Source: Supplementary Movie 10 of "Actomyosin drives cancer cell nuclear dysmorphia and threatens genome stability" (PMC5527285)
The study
The authors examine what sets the shape and integrity of the nucleus in human cancer cells, testing the role of actomyosin contractility and its regulators in culture and in tumours in living mice.

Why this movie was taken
It extends the cell-culture work to a living animal. Human MDA-MB-231 breast cancer cells stably expressing AcGFP-LAP2β (green, nuclear envelope marker) and H2B-mCherry (magenta, chromatin) were injected under the nipple of nude mice. Once a tumour had formed, its margin was exposed under anaesthesia and imaged by laser scanning microscopy, 20–80 µm from the margin. No siRNA or drug treatment is mentioned for this movie. The panels appear to be, left to right, green, magenta and the merge; they carry no channel labels. Frames are 1 min apart, with a printed clock from 0 to 40 min. No scale is given for the movie. Marker brightness may differ between cells.

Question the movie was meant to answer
How do the shape of individual nuclei, and the envelope marker relative to the chromatin, behave over tens of minutes in tumour cells in a living animal?

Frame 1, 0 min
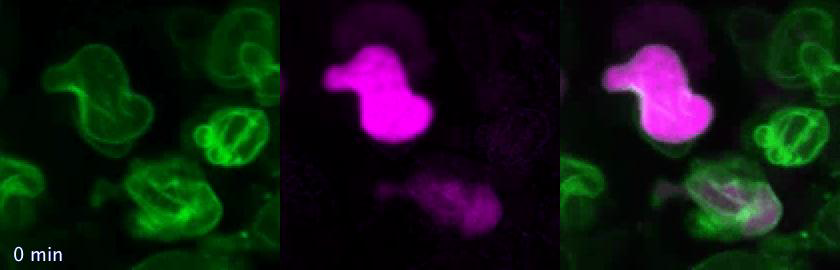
These are human breast cancer cells growing at the edge of a tumour in a living mouse, and the part under study is the nuclear envelope. LAP2β spans the inner nuclear membrane and binds B-type lamins and chromatin-associated proteins, so it normally lies closely against the chromatin that H2B marks. Nuclear shape reflects a balance: lamina and chromatin resist deformation, while actomyosin, microtubules and crowded neighbours push or pull. In cultured cells, contractile pressure can force envelope out through weak spots in the lamina, forming blebs. The movie tests whether nuclei in tissue hold their shape or keep remodelling.

The nuclei are already far from oval. The H2B-bright nucleus, about 20 µm long, has lobes, a narrow side protrusion filled with chromatin, and linear LAP2β folds suggesting slack or indented envelope. LAP2β lines its chromatin all the way round, so envelope and chromatin are together; a second, fainter LAP2β arc lies about 2 µm beyond one end. The gap under the arc holds weak LAP2β but almost no H2B, which fits ER-filled cytoplasm of the same cell better than a bleb, though an overlapping nucleus could look similar. A neighbour has deep folds and small round side buds, but its H2B is too weak to show whether they contain chromatin. One frame cannot show whether these shapes are stable or which force made them.

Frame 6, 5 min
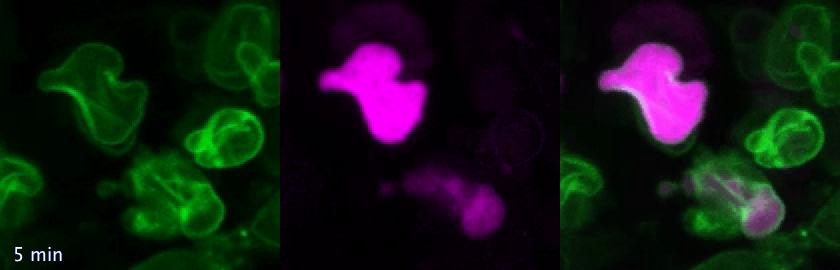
The nuclei are being reshaped within minutes, each in its own way, so the irregular outlines are not fixed. In the H2B-bright nucleus, a shallow notch deepens progressively into a cleft between two lobes, while the far lobe turns from round to angular and tapers. LAP2β follows the chromatin into the cleft, so envelope and chromatin bend inward together there. The faint outer LAP2β arc persists at the tapered end, lying closer to a chromatin edge that keeps its own LAP2β line, so it is a lasting structure but probably not a detached piece of this envelope.

The strongly folded neighbour begins to elongate (length about 1.3 times its width at first, 1.4 by 5 min) as its parallel folds give way to a curved one, and its side buds remain. In the dimmer nucleus below, a rounded H2B-containing lobe becomes more distinct beyond a LAP2β-rich neck, although a focus shift or overlapping nucleus could contribute.

Breathing or tissue drift should displace neighbours together, so this steady, local indentation suggests forces acting on individual nuclei, probably cytoskeletal contraction or pushing by adjacent cells. The movie labels neither, so the source remains open.

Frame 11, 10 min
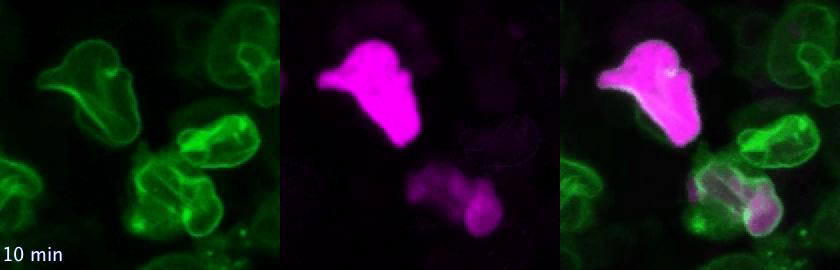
The bright nucleus keeps remodelling without a visible break in its envelope. Its open cleft narrows steadily to a slit and is almost shut by 10 min, leaving a LAP2β-rich crease, while the lobe beyond it becomes a slender taper. The envelope has probably folded as the lobe was squeezed or drawn out. The tip now reaches the faint outer arc, and the gap under that arc lies mainly along the adjacent flank, where a strong LAP2β line still hugs the chromatin. The nucleus therefore seems to move and thin beside a structure outside it, such as the ER-filled edge of its own cytoplasm, rather than chromatin sliding inside its envelope.

The folded neighbour keeps elongating, to about 1.6 times as long as wide by 8-10 min, with its LAP2β folds gathering along one side and its side buds still projecting. In the dimmer nucleus, the rounded lobe persists, supporting real lobulation. On its opposite side, a small H2B body stays outside the LAP2β-rich rim, possibly a chromatin bud or micronucleus. A more distant spot carrying H2B and LAP2β, seen beyond this body on a thin connection until 5 min, vanishes by 6 min, through retraction or loss of focus.

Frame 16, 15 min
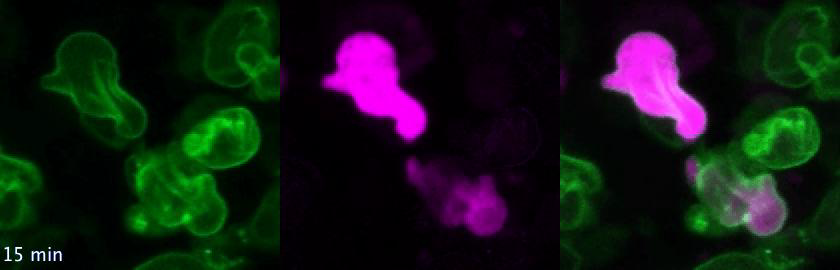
The bright nucleus is developing a waist, so its slender taper becomes a rounded knob on a neck. From about 12 min, the flank facing the outer arc indents steadily while the opposite side hollows more gently; the main body rounds up and its side protrusion shortens. The old crease opens out, and long LAP2β folds now run through the neck, as expected if surplus envelope pleats where the nucleus is squeezed. A local contractile band or a neighbouring cell probably pinches it, but neither is labelled.

A strong LAP2β line follows the chromatin into this waist, while the fainter outer arc stays behind and spans the hollow, now 2-3 µm away. The hollow holds weak LAP2β and almost no H2B, so it is probably ER-containing cytoplasm, although an out-of-plane fold or another nucleus remains possible.

The folded neighbour stays elongated until about 13-14 min, then rounds abruptly by 15 min and its side buds merge into the outline, so its deformation is partly reversible unless it rolled in the focal plane. In the dimmer nucleus, the outlying H2B body narrows into a finger apparently joined to the main chromatin and bordered by its own faint LAP2β loop, as expected for an envelope-wrapped bud or a tethered micronucleus.

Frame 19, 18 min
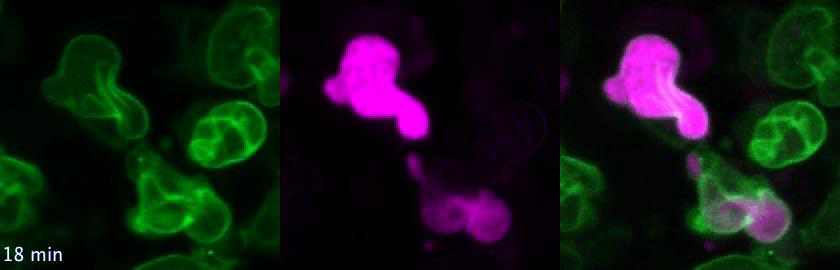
The bright nucleus holds its waist and knob while its side protrusion changes from a pointed tip to a rounded bud on a narrower base, mostly by 17 min. Chromatin fills the bud, though its H2B signal is weaker than in the main body, so envelope and chromatin are moving out together rather than the membrane herniating alone. Pressure inside the nucleus or release of a local pull could round it. The flank opposite the outer arc bends in more sharply, the LAP2β pleats persist through the neck, and a small LAP2β loop appears beside them, probably infolded envelope. The outer arc dims only slightly and stays separate from the LAP2β line on the chromatin edge.

The folded neighbour swells in the focal plane, its outline now smooth, and its crowded folds resolve into a few partitions crossing its interior. Its side buds no longer project. In the dimmer nucleus, LAP2β sharpens around two chromatin lobes. The H2B finger stays the same distance beyond them, linked only by a veil of H2B about half as strong as in the main body, so whether it remains a bud is less certain.

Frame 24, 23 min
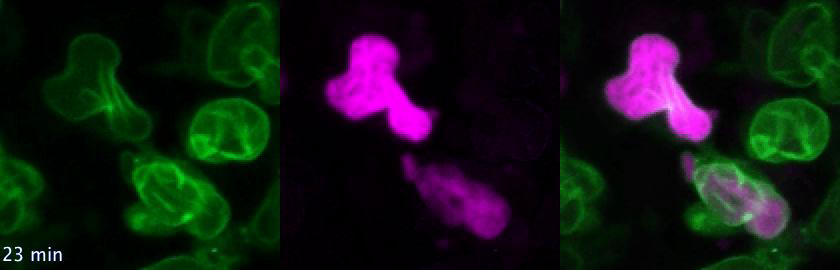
The bright nucleus is redistributing its contents among lobes, not simply being pinched tighter. Its rounded side bud broadens steadily into a wide lobe continuous with the main body, while the neck toward the knob becomes longer and more distinct, narrowing only from about 5 to 4.7 µm and still carrying LAP2β pleats. From about 20 min the knob sprouts a small H2B-dim spike, clear by 22 min; this is probably a new local protrusion of chromatin, from a pull or pressure at one spot, though something overlapping could mimic it. The outer arc, separate until 20 min, fades from view by about 23 min without any change in the envelope line beside it.

The folded neighbour enlarges further, its section now about 30% bigger than at 14 min, and its thick LAP2β partitions soften but do not disappear. Slack envelope being smoothed by swelling would fit, as would a wider part of the nucleus moving into focus.

The dimmer nucleus changes fastest. Between 19 and 20 min its chromatin, drawn toward the outlying H2B finger, becomes rounded and rimmed by strong LAP2β; it then elongates with lengthwise folds. Sudden release of tension would fit, but so would a focus shift. The finger rounds up beside a gap, then stretches back to meet the chromatin at 23 min, so bud or micronucleus remains unresolved.

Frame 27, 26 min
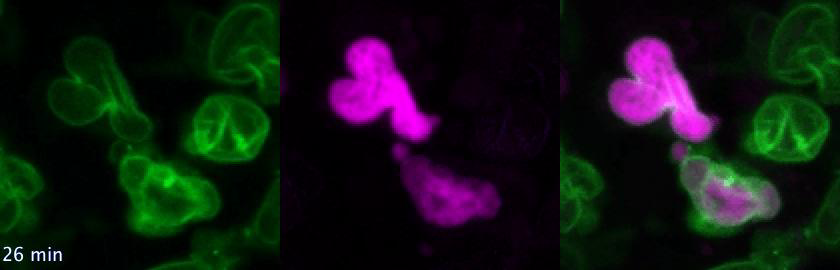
The dimmer nucleus is pushing out a new bleb beside its outlying H2B finger. At its end nearest the finger, a LAP2β-rimmed lobe appears at 24 min and swells by 26 min. H2B inside is about half that of the densest chromatin, so envelope has probably bulged ahead of most chromatin, as when pressure finds a weak patch of lamina; an overlapping part of the nucleus could look similar. In other cells, nuclear blebs likewise hold about half the DNA density of the nuclear body [PMC11883270]. The finger stretches into a thin strand at 25 min, then rounds into a bead at 26 min, still bordered by its own faint LAP2β loop. This suggests an envelope-wrapped bud on a tether, recoiled or severed, though the link may simply lie out of focus.

In the bright nucleus, the broad side lobe is being set apart from the upper one: a LAP2β-lined cleft cuts inward from 25 min and the lobe rounds. The small LAP2β loop beside the pleats lengthens to meet the cleft by 26 min, so a fold now crosses between lobe and body, although H2B stays continuous there in projection. Pleats and spike persist. In the folded neighbour, the softened partitions sharpen again into thick V-shaped folds.

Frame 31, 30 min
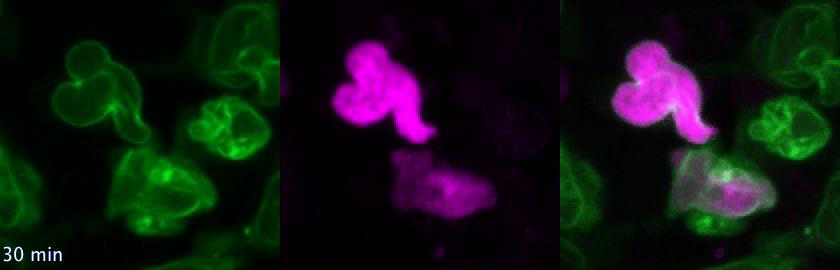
The dimmer nucleus inflates its new bleb into a compartment spanning its whole end, mostly between 26 and 28 min. LAP2β rims a smooth, swollen lobe by 28 min, while H2B inside stays weak and fairly even, near half that of the denser chromatin kept at the opposite end. Growth over successive frames favours a real bulge, probably driven by pressure through weakened lamina and filled with sparse or loosened chromatin. By 30 min its outline turns angular and its rim blurs, as if tension has dropped; leakage is possible, but nothing here reports rupture. The H2B bead lies against the bleb from 27 min, so the earlier gap does not establish severing.

The bright nucleus bends: its straight neck pleats curve, the flank bows outward, and the knob narrows into a hooked tip that absorbs much of the spike. A LAP2β fold crosses behind the side lobe, yet H2B remains broadly continuous, so the lobe is folded over rather than pinched off.

The folded neighbour crumples from 27-28 min. Its section shrinks by about a fifth between 25 and 30 min, its V-folds give way to clustered LAP2β loops, and small buds project again on the side where they had been absorbed. Local compression or a change in the plane crossing this nucleus would fit.

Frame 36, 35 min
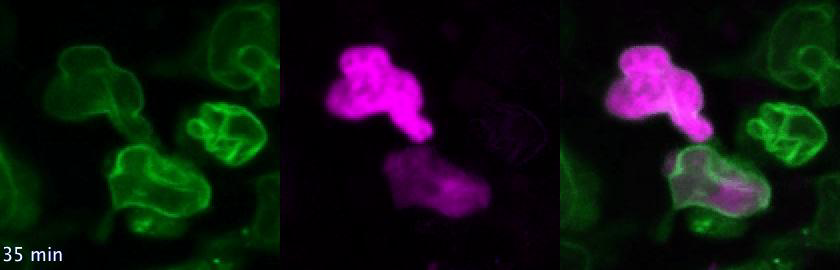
The dimmer nucleus keeps its bleb and regains a well-defined envelope. LAP2β resolves from a blurred patch into lines from 31-32 min, when a bay indents the margin between bleb and main body; the bay then fills, and by 35 min a sharp rim surrounds both, with an inward fold marking their junction. The bleb still holds weak H2B, so this is neither collapse nor full retraction, and the blurring at 30 min now looks more like folding or a focus shift than leakage. Its step in H2B density softens because the dense end dims by about 15% while the bleb stays level, so chromatin loosening or turning out of focus there fits better than chromatin filling the bleb. The H2B bead still sits just outside the sharp rim.

The bright nucleus loses its hook by 32-33 min, and its tip becomes a blunt, chromatin-filled knob, as if a local pull eased. The cleft between its upper and side lobes then shallows, while a new notch sets off the knob. The side lobe's H2B and rim also blur from 33-34 min, so it may be tilting out of the plane, and relaxation of the cleft is less certain than the notch.

The folded neighbour's crowded loops open into a few straight LAP2β partitions from 32 min, but its section stays small and its side bud still projects, so it remains crumpled.

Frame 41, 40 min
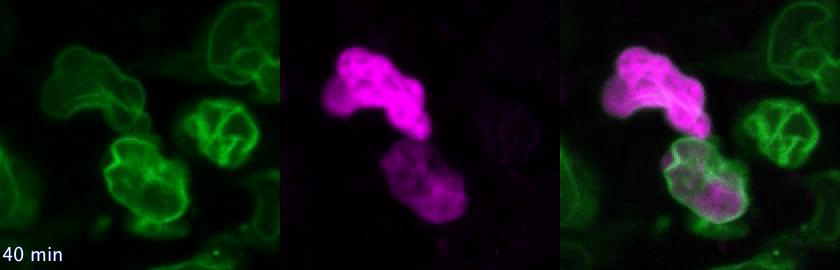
The dimmer nucleus is becoming more compact while keeping its two-compartment organisation. Its tapered, chromatin-dense end rounds and draws in, mostly after 37 min, and the whole nucleus shortens by about a tenth; yet the bleb keeps its LAP2β rim and weak, now patchier H2B, still about two-thirds of that in the dense end. The rim indents into a sharp notch where the H2B bead sits, so the bead, or whatever lies around it, may be pressing on the envelope; bud or micronucleus remains unresolved.

The bright nucleus keeps its length of about 20 µm but thickens its neck, and its tip narrows slightly against the dimmer nucleus's rim from about 36-37 min. Compression by that neighbour, or chromatin flowing back from the knob, would fit. Its body bends into an arch, with LAP2β pleats along the concave side, where envelope should be slack. Its side lobe stays dim and blurred, probably tilted out of the plane, so part of the arch may be a rotation.

The folded neighbour rounds in outline from 38-39 min without enlarging or losing its folds. Its side bud blurs but still projects, so loss of focus is likelier than retraction.

Over 40 minutes these three nuclei never settle: envelope and chromatin mostly deform together, with local mismatches. The nucleus beside them with overlapping lobes changes much less, so deformability differs between neighbours. The forces responsible remain untested here.

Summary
A nucleus's shape depends on lamina and chromatin resisting the cytoskeleton, neighbouring cells and internal pressure. LAP2β marks the membrane bound to that lamina and chromatin, so the movie shows whether envelope and chromatin yield together. In the H2B-bright nucleus, a cleft deepened and closed to a crease by 10 min. A waist then formed (12-18 min), and a side bud broadened into a lobe by 23 min. The nucleus bent and hooked by 30 min, lost the hook by 33 min, and bent into an arch by 40 min, keeping a length of about 20 µm. LAP2β pleats gathered in its neck and later along its concave side, where surplus envelope would be expected to fold. The folded neighbour elongated (0-12 min), rounded abruptly and absorbed its side buds (14-16 min), enlarged until 25 min, then shrank by about a fifth and crumpled with buds projecting again by 30 min; it stayed that size. The dimmer nucleus grew an H2B-poor bleb from 24 min, kept it, and compacted its chromatin-dense end after 37 min. Neighbours changed out of step, which suggests local forces, probably contractility or crowding, on weakly resisting nuclei.

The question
The movie answers partly. It shows clearly that individual nuclei in a living tumour can change shape continually over minutes, sometimes reversibly: compare the bright nucleus at 0, 10, 23, 30 and 40 min. LAP2β follows the chromatin edge through clefts, necks and lobes. The main exception is the dimmer nucleus's bleb (24-40 min), where LAP2β encloses sparse H2B; complete separation is not established. The faint outer arc beside the bright nucleus (0 to about 20 min) lies outside an envelope line that stays on the chromatin, so it is probably ER-filled cytoplasm or overlap, not detached envelope. Not every nucleus behaves this way: the neighbour with overlapping lobes changed much less, as did a large nucleus just below in the companion untreated movie, which contains this field. That argues against bulk tissue drift or refocusing as the main cause. Only about three nuclei can be followed closely, in what appears to be one optical plane, so tilt or local focus shifts could contribute, as in the bright nucleus's side lobe after 33 min. H2B is partly saturated in that nucleus, so its internal density cannot be compared reliably. Without a contractility marker or treatment, the movie cannot identify the cause, nor does it report rupture.

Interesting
The dimmer nucleus's bleb lasts at least 16 min, with H2B at about half the level of the dense chromatin at first and about two-thirds at the end. Blebs in other cells also hold about half the DNA density of the nuclear body, while their lamin B1 varies [PMC11883270], so a locally thin lamina here is a guess. I am fairly confident of the bleb, but not of its cause. Imaging lamin B1 and lamin A/C with a nuclear-import reporter, in z-stacks, would test this and reveal leakage.

An H2B bead beside that nucleus carries its own faint LAP2β loop from about 11 min, stretches, rounds up and ends in a notch of the nuclear rim (23-40 min). It could be a tethered bud, a micronucleus or a fragment of another cell; I am unsure which. Fast z-stacks followed by correlative electron microscopy would show any bridge, and cGAS recruitment would show whether its envelope is open.

The bright nucleus's tip narrows slightly and its neck thickens where it meets the dimmer nucleus's rim (36-40 min), so crowded cells may press on each other's nuclei. This is speculative: plasma membranes are unseen and the timing may be coincidence. Labelling membranes and myosin II in neighbouring cells, then inhibiting contractility in only one, would test it.

